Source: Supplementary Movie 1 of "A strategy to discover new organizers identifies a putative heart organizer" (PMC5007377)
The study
The authors take small pieces of tissue from early chick or quail embryos, graft them or culture them together, and test whether the endoderm of the anterior intestinal portal (AIP, the fold that forms the foregut, close to the developing heart tube) influences the fate and regional character of mesoderm.

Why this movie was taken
It belongs to the in vitro co-culture tests. Mesoderm #3 (anterior-medial mesoderm next to Hensen's node, prospective head mesoderm, not fated to form heart) from a stage HH5 embryo was cultured for 48 h with AIP endoderm from a stage HH8 embryo, on a filter floating on medium. The movie shows one live explant, in greyscale, apparently by transmitted light with no fluorescent marker; the grainy background is probably the filter. Single panel, no labels. Which part is mesoderm and which endoderm is not marked. The control culture, with lateral non-AIP endoderm, is not shown. Frame interval, playback speed and scale are not given.

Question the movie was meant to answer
After 48 h with AIP endoderm, does the explant show any activity of its own, and if so, where and with what timing?

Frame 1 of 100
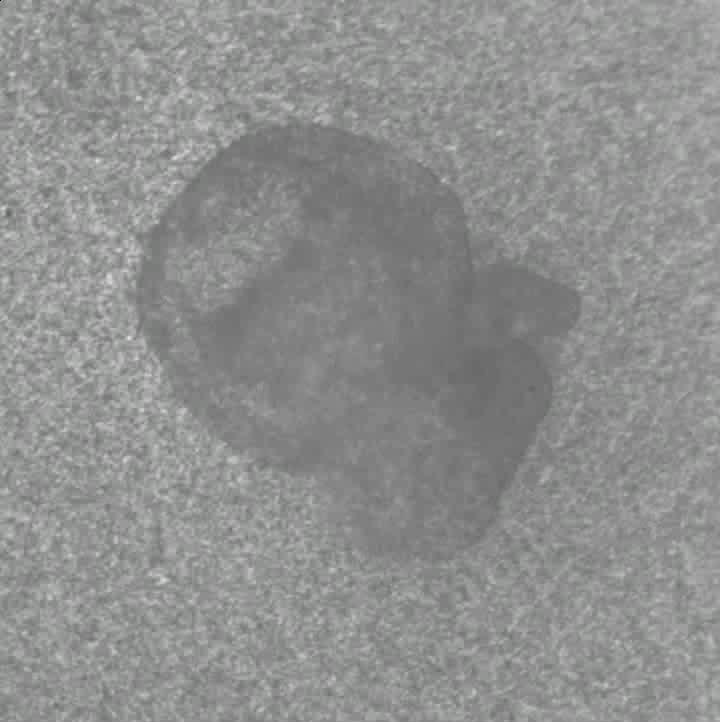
Two tissues that have lived together for 48 h make up this explant: head-fated mesoderm from beside Hensen's node, and endoderm of the AIP, the foregut fold that lies against the forming heart. In the embryo, heart muscle normally comes from lateral precardiac mesoderm, and in other work anterior endoderm supplies signals that support its differentiation. The experiment asks whether AIP endoderm can push mesoderm with a different fate toward the heart. A living explant can answer by function: differentiated cardiomyocytes assemble sarcomeres, cycle calcium spontaneously and, once coupled by gap junctions, contract together, so rhythmic local shortening with no outside stimulus would be strong evidence of heart muscle.

The pieces have healed into one compact, smooth-edged body, which suggests cohesive, surviving tissue. It has a large rounded part joined to smaller, denser lobes. Within the rounded part, a paler patch lets the filter grain show through, bordered by a darker rim and band; this is probably a thin-walled or fluid-filled vesicle beside thicker tissue, since contrast here reflects thickness and density. Neither tissue can be assigned to a lobe by shape alone, and a single frame cannot show whether any region contracts.

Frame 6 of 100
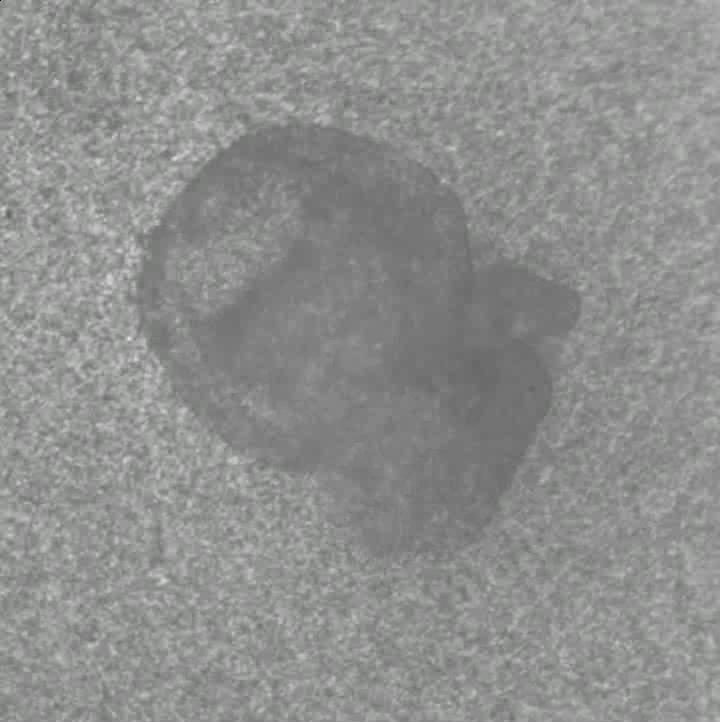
The explant rests, then makes a sudden local movement, probably a contraction. Apart from slight changes in image grain, the tissue holds still through frame 5. In the latest frame the lower lobe and the adjoining part of the main body shift together: the lobe darkens, its internal mottling rearranges, and its outer corner and free lower-left margin draw inward by about one percent of the explant's long axis. The opposite side edge does not bulge outward to compensate. The thin-walled rounded end barely moves, and the small side lobe and filter hold still, so drift of the whole explant or the filter is unlikely.

Growth or cell migration would creep rather than start within one frame, though the unknown frame interval limits this argument. A quick, coordinated inward pull fits electrically coupled, contractile cells shortening together, and the most displaced area may be pulled passively by muscle nearby. One movement does not establish a beat; relaxation to the resting shape and repetition would.

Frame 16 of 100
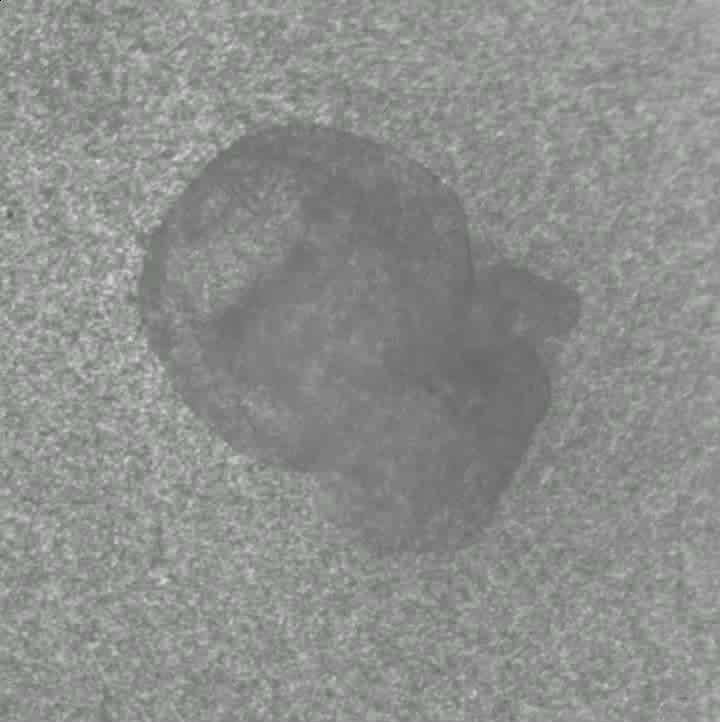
The contractile tissue relaxes within one frame step, rests, and contracts again, so the explant now shows repeated, reversible movement rather than a single twitch. By frame 7 the lower lobe has regained its resting outline and mottling. At frame 11 it makes a smaller twitch, confined almost entirely to the lobe, and recovers by frame 12. At frame 16 the full movement returns: the lobe darkens, its outer corner and lower-left margin draw in as far as at frame 6, and the vesicle's outer rim is tugged very slightly the same way. A short bright curved line shows in the dense tissue above the lobe. The image is also re-encoded at frame 16, but that alone would not pull the lobe's margin inward.

Return to the same shape fits cells that shorten as cytosolic calcium rises and lengthen as it is cleared, with elastic recoil of the attached tissue helping. Recurrence in the same region suggests a spontaneously active, coupled group of cells, probably cardiomyocytes. The small twitch could be fewer cells firing, or a full contraction caught part-way. Smooth muscle could also contract spontaneously, though typically more slowly, and the unknown frame interval leaves the speed unresolved.

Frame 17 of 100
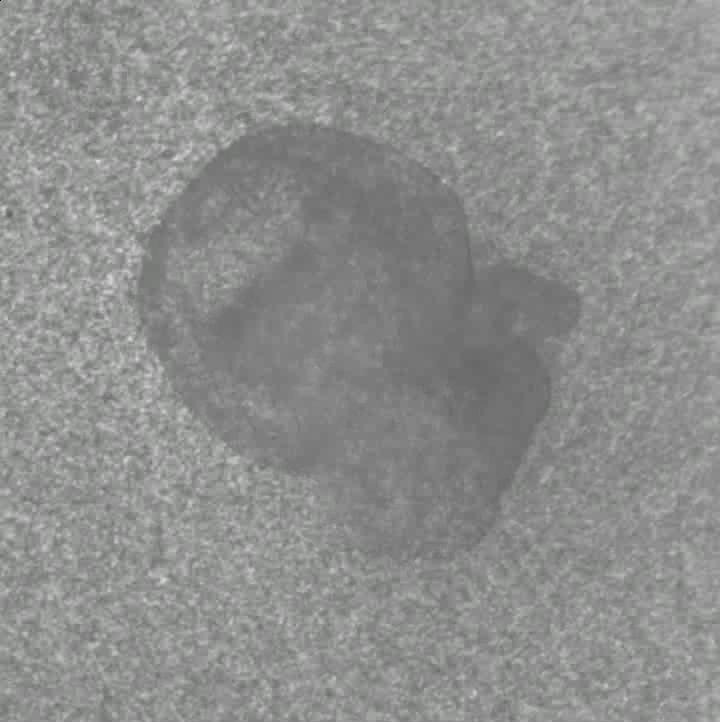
The contractile tissue has already relaxed, reversing the second full movement within one frame step. The lower lobe is paler again, its coarse mottling is back, and its outer corner and free lower-left margin have moved out to where they sat before the contraction. The adjoining flank settles outward, the vesicle-like end eases back very slightly, and the side lobe and filter do not move.

This fits calcium being removed from probable cardiomyocytes, so that cross-bridges detach and the stretched neighbouring tissue recoils. The vesicle wall returns in the same step as the lobe, so it is probably dragged passively by one contractile region. Shortening and relaxation together occupy less than two frame intervals here, as they did at frames 6 and 7. The contraction is therefore close to the limit of what this sampling can follow, and its true duration remains unknown.

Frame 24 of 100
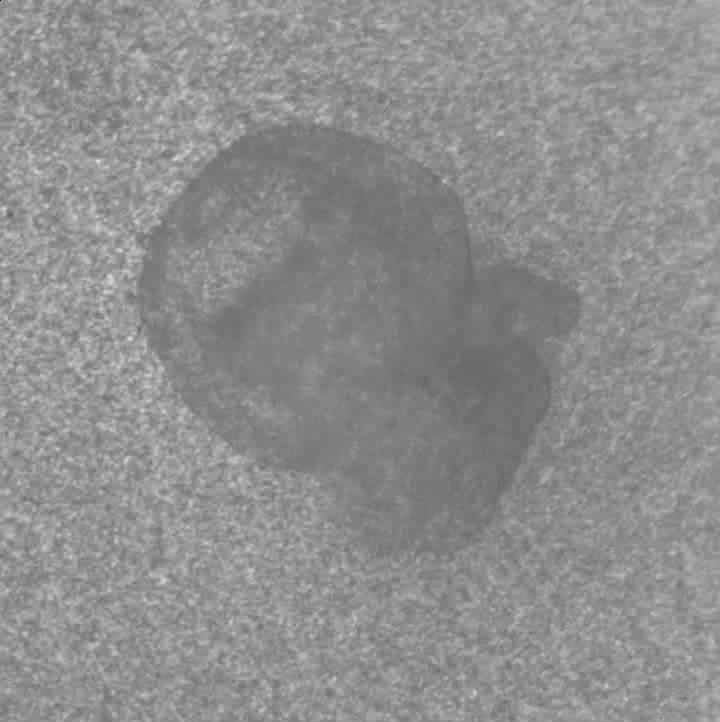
The contractile tissue rests from frame 17 to 23 and then contracts fully for the third time at frame 24. The lower lobe abruptly darkens and its mottling rearranges, its outer corner draws in, and the flank and texture of the adjoining main body shift with it. The side lobe and filter stay put, and the vesicle's outer rim hardly moves this time.

The three full contractions come at frames 6, 16 and 24, giving intervals of ten and eight frames: similar, but too few to call regular, and the small twitch at frame 11 falls between the first two. Brief movement separated by longer rest fits spontaneous pacemaking, probably immature cardiomyocytes that depolarise slowly between beats until they fire and release calcium. In the embryo, chick heart muscle begins beating around HH9 to HH10 (PMC5715694), so 48 h allows enough time. Recurrence at the same place suggests a stable contractile patch, but motion alone cannot show whether the mesoderm formed it.

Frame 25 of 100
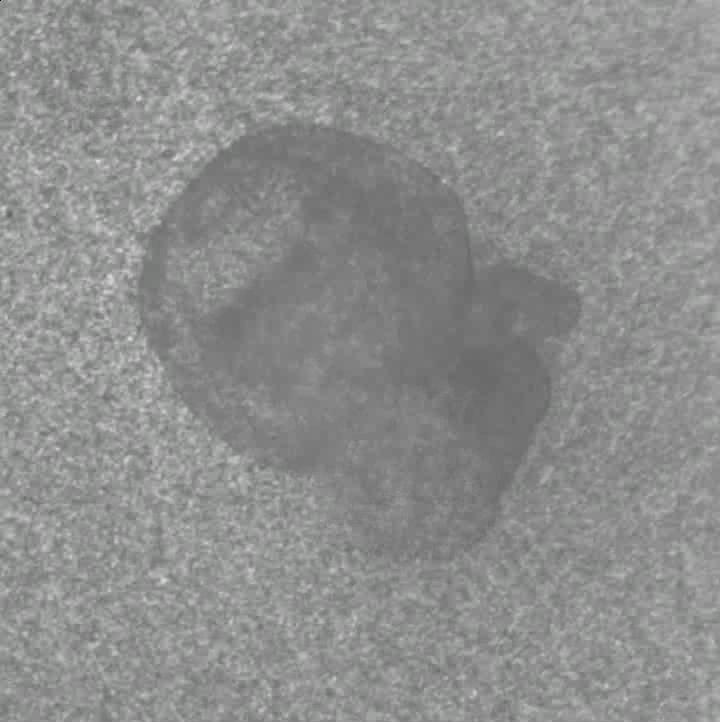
The contractile tissue has relaxed, ending the third full movement within one frame step. The lower lobe is paler and its coarse mottling has returned; its outer corner and free lower-left margin are back at their resting positions, and the adjoining main body has settled. The vesicle-like end, the side lobe and the filter hold their places.

This is the third time that one frame has been enough for the lobe to go from shortened to resting, so the cells, probably cardiomyocytes, end each contraction promptly and together. Prompt, complete return also suggests that the attached tissue is elastic and is not being permanently reshaped. The contracted lobe looked much the same at frames 6, 16 and 24, which favours one stable, coupled patch being recruited each time. Cells firing independently would more likely make the movement vary from one contraction to the next.

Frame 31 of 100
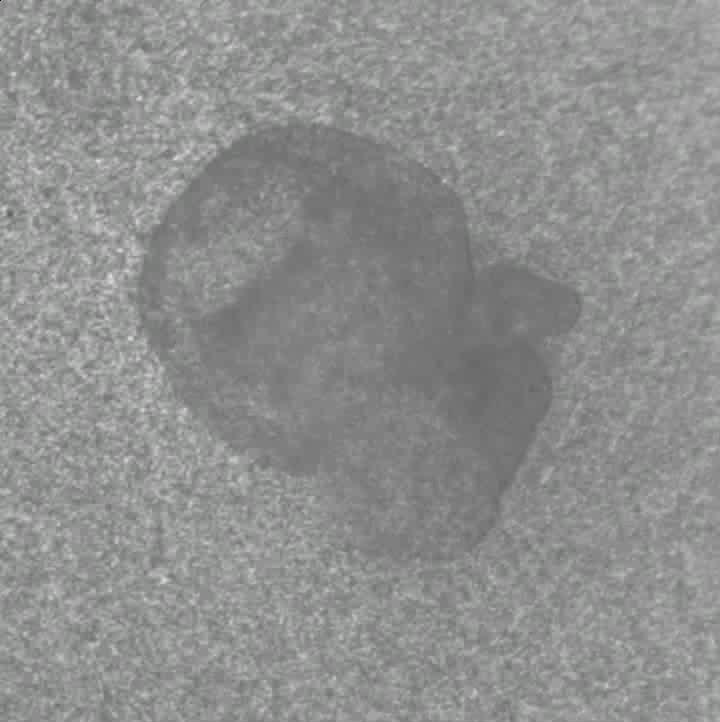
The contractile tissue stays at rest throughout this interval. From frame 25 to 30 the lower lobe keeps its extended outline, and its outer corner and lower-left margin do not draw in. At frame 31 the fine texture changes all over the image, filter included, as the video is re-encoded; the lobe neither shortens nor darkens, so this is not a contraction.

The rest has now lasted at least as long as most of the pause before frame 24. A long rest between brief contractions fits cells, probably cardiomyocytes, in which calcium has fallen to its resting level while a slow pacemaker depolarisation builds toward threshold. The movie does not report voltage or calcium, so that mechanism is an inference from the timing of the movement alone.

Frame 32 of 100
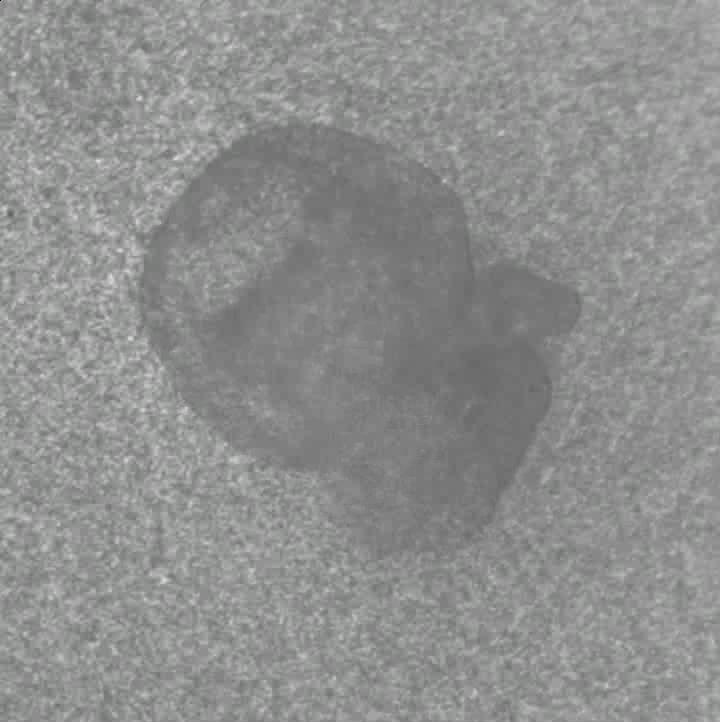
The contractile tissue leaves rest and makes its fourth full contraction within one frame step, and the pull reaches well beyond the lower lobe. The lobe darkens, and its outer corner, lower-left margin and the neighbouring flank draw in toward the main body. The dark band bordering the vesicle-like patch shifts toward the lobes, and the vesicle's far rim follows very slightly inward. Tissue on both sides therefore moves toward the middle of the explant, while the side lobe and filter stay put. The short curved line in the dense tissue above the lobe is brighter than in earlier contractions, probably a surface crease as the tissue buckles.

This convergence is the clearest sign so far of active shortening. Actin-myosin force, probably in coupled cardiomyocytes, would gather the attached tissue and make the lobe thicker and darker. The vesicle wall is probably dragged passively, though conduction into contractile cells in the main body could also contribute. The interval is again eight frames, after ten and eight, so the full contractions have been fairly evenly spaced up to here.

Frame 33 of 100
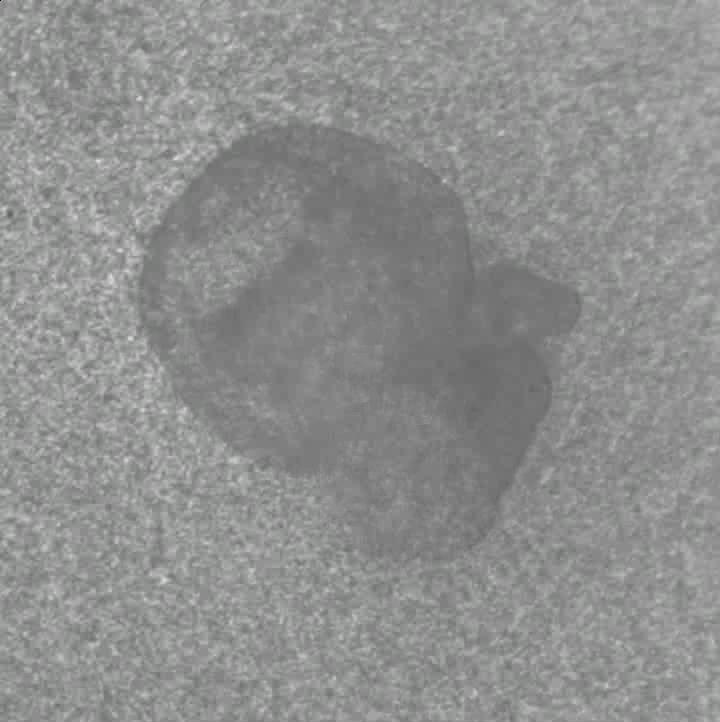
The contractile tissue relaxes completely, reversing the inward pull of the fourth full contraction in one frame step. The lower lobe becomes paler and its outer corner moves back out from the main body, while the dark band shifts back toward the vesicle-like patch and the far rim edges slightly outward. The lower-left flank of the main body also spreads a little outward, the bright line above the lobe disappears, and the side lobe and filter hold still.

Cardiomyocytes, if these are the cells at work, would be pumping calcium back into stores and out across the membrane, so cross-bridges detach and the stretched neighbouring tissue recoils. The lobe probably lightens as it thins. Both ends reverse within the same frame step, which fits one contractile region dragging passive tissue, though near-synchronous contraction across the explant would look similar. The bright line comes and goes with the shortening, as expected of a fold that opens flat when the tension is released.

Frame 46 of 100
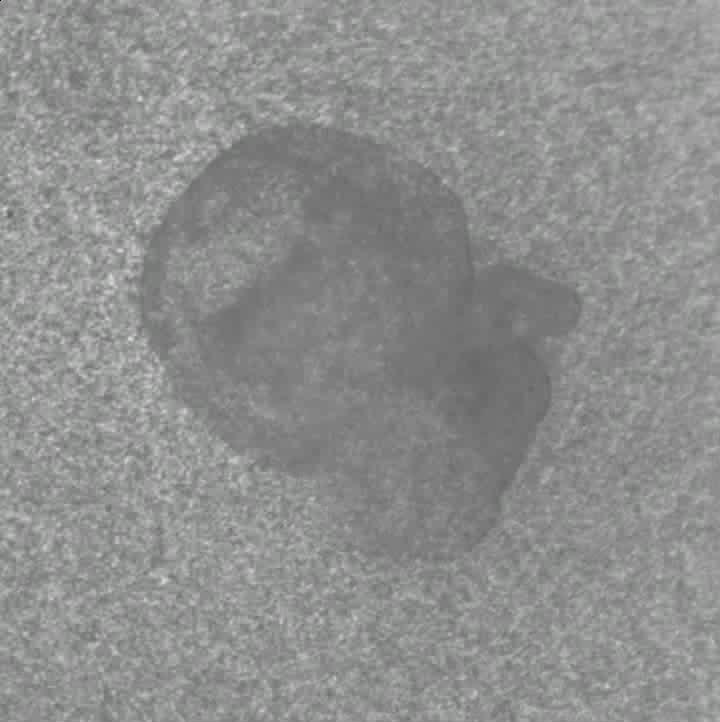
The contractile tissue rests for the whole of this interval, the longest pause so far. From frame 33 to 46 the lower lobe keeps its extended outline, with no inward movement of its corner or margin and no darkening. The slight changes around frames 40 and 41 affect the filter as much as the tissue. At frame 46 the texture changes across the entire image as the video is re-encoded, without any contraction.

The earlier full contractions came eight to ten frames apart, so at least one is missing here. Either the pacemaker cells, if present, paused or failed to recruit the contractile patch, or a contraction fell between frames, which is possible because each occupies less than two frame intervals. The unchanged resting outline shows that the relaxed tissue holds a stable length. It does not distinguish these explanations, which would need faster sampling.

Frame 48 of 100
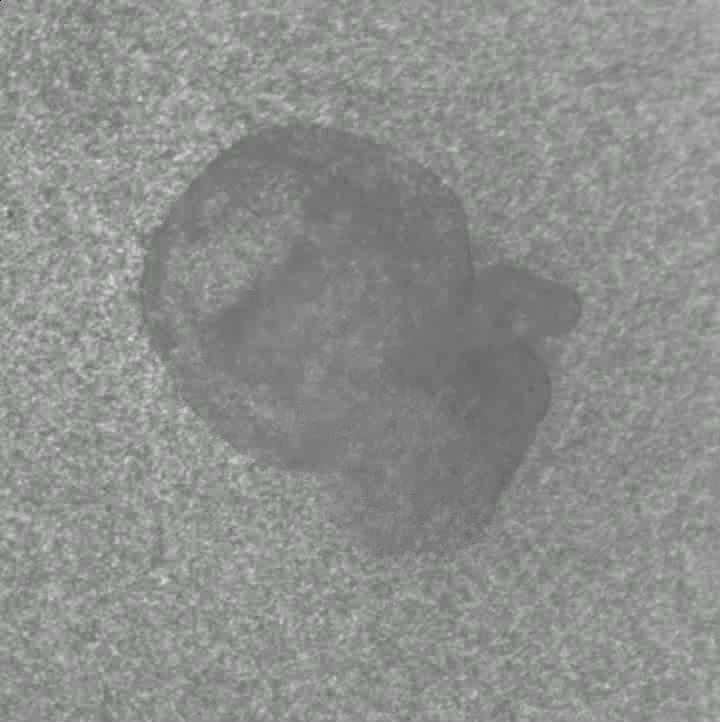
The contractile tissue contracts fully again at frame 48, sixteen frames after the previous contraction. The lobe darkens and its mottling blurs, while its outer corner and free lower-left margin draw in toward the main body, as they did at frame 32. The adjoining flank moves the same way, and the vesicle's far rim is pulled very slightly toward the lobes. The side lobe and filter hold their places, so the explant is deforming rather than drifting.

Actin-myosin force in coupled, probably cardiomyocyte-like cells would compact and thicken the lobe like this. The lobe and the vesicle end move in the same frame, so no order of activation can be read; passive pull along the attached tissue is enough to explain the vesicle's part. The contraction is as strong at the lobe as the earlier ones, so the long rest before it was not failing contractility. The gap is twice the previous interval, which would fit one contraction dropped or unsampled, but one such gap cannot show which.

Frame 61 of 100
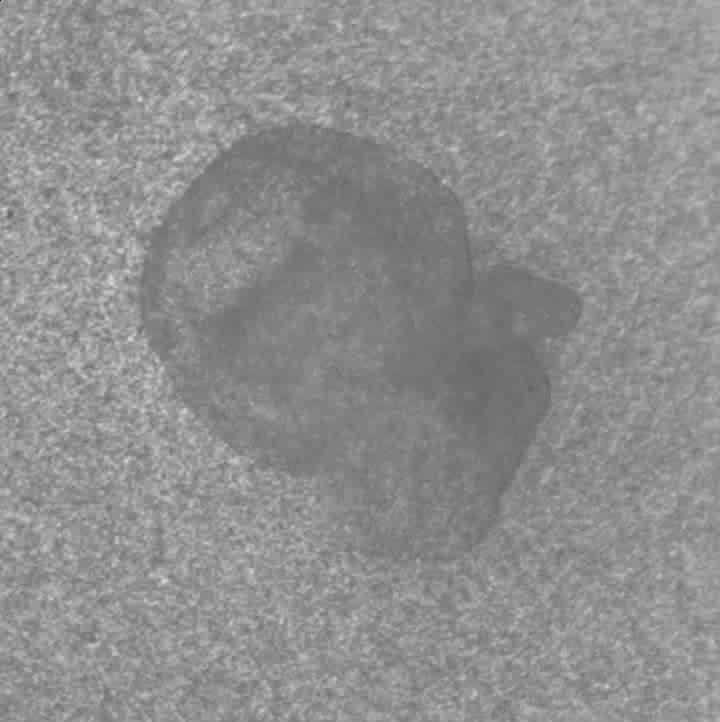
The contractile tissue relaxes at once after frame 48, twitches weakly at frame 57, and contracts fully at frame 60. By frame 49 the lower lobe has lightened, its outer corner is back out, and it then rests through frame 56. At frame 57 the lobe's corner and margin draw in by a little over half the usual distance and recover by frame 58. At frame 60 the lobe darkens strongly, its corner and lower-left margin draw in, the flank lifts, the vesicle's rim is pulled inward, and the bright curved line reappears in the dense tissue above the lobe. At frame 61 all of this has reversed, although re-encoding alters the fine texture in the same frame.

The full interval is twelve frames, so the spacing is not fixed: ten, eight, eight, sixteen and twelve so far. The weak movement could be a smaller group of cells firing, or a full contraction caught as it began or ended. Either way, the same patch of probable cardiomyocytes is active more often than the full contractions alone would suggest.

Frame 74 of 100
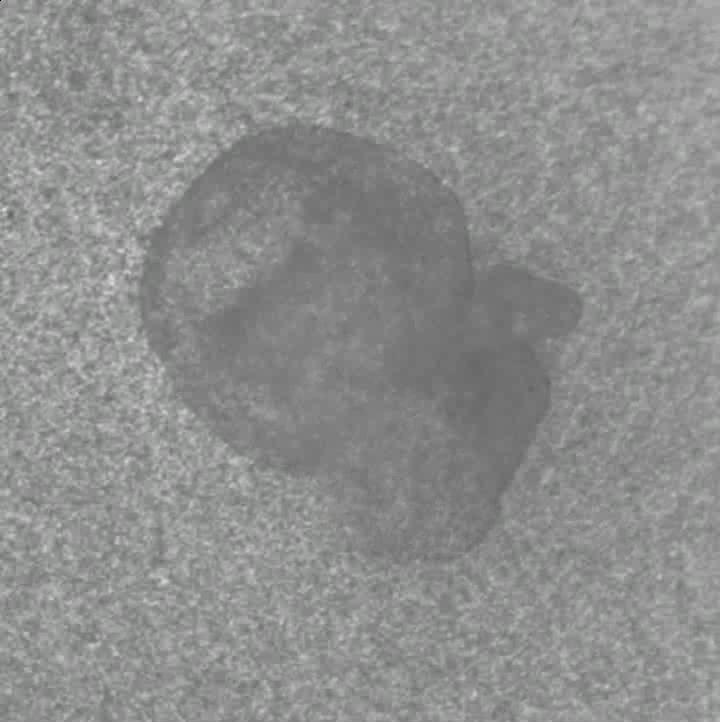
The contractile tissue makes three weak contractions here, at frames 64, 67 and 72, and no full one. Each time the lower lobe's mottling shifts and its outer corner draws in by roughly half the distance seen in full contractions, and it recovers in the following frame. At frames 64 and 72 the movement stays within the lobe; at frame 67 the flank and the adjoining main body move too. The vesicle rim, side lobe and filter hold still, and no bright line appears above the lobe. The tissue is at rest at frame 74.

Contractions come only three and five frames apart here, closer than any full ones. The excitable cells are therefore not silent between full contractions. Incomplete spread of excitation through the coupled patch, with only the lobe recruited, would give small, local movements like these. Alternatively, they are full contractions caught only at their beginning or end, since each lasts less than two frame intervals. The movie cannot separate these.

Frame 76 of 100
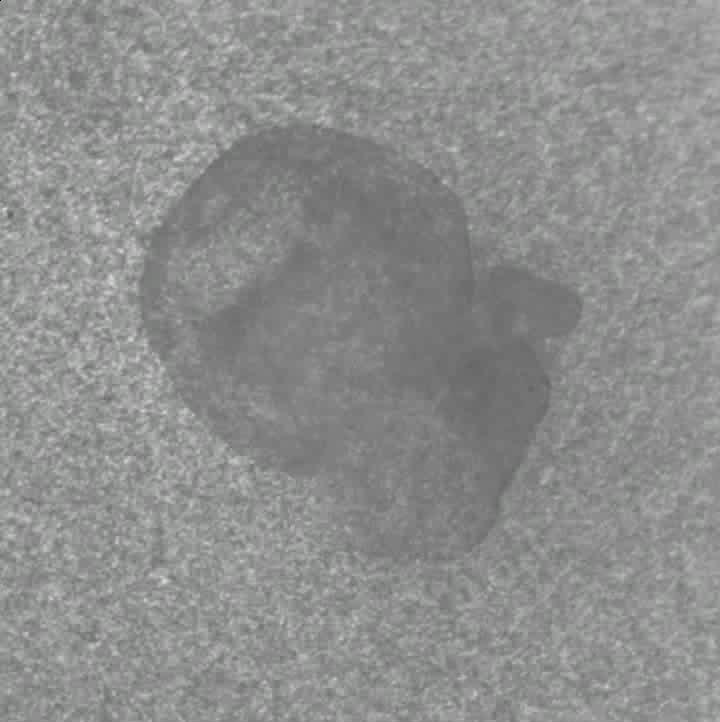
The contractile tissue is at rest. At frame 76 the fine texture changes across the whole image, filter included, as the video is re-encoded, but the lower lobe keeps its extended length, its outer corner does not draw in, the tissue does not darken, and the vesicle rim, side lobe and main body keep their places.

From the biological side this is a pause: after the weak contraction at frame 72 the tissue has returned to the same resting shape that it takes up after every contraction. A stable resting length is expected if cytosolic calcium has fallen and the cells, probably cardiomyocytes, have released their cross-bridges. Sixteen frames have now passed since the last full contraction, as long as the earlier pause before frame 48, though weak contractions have broken this one.

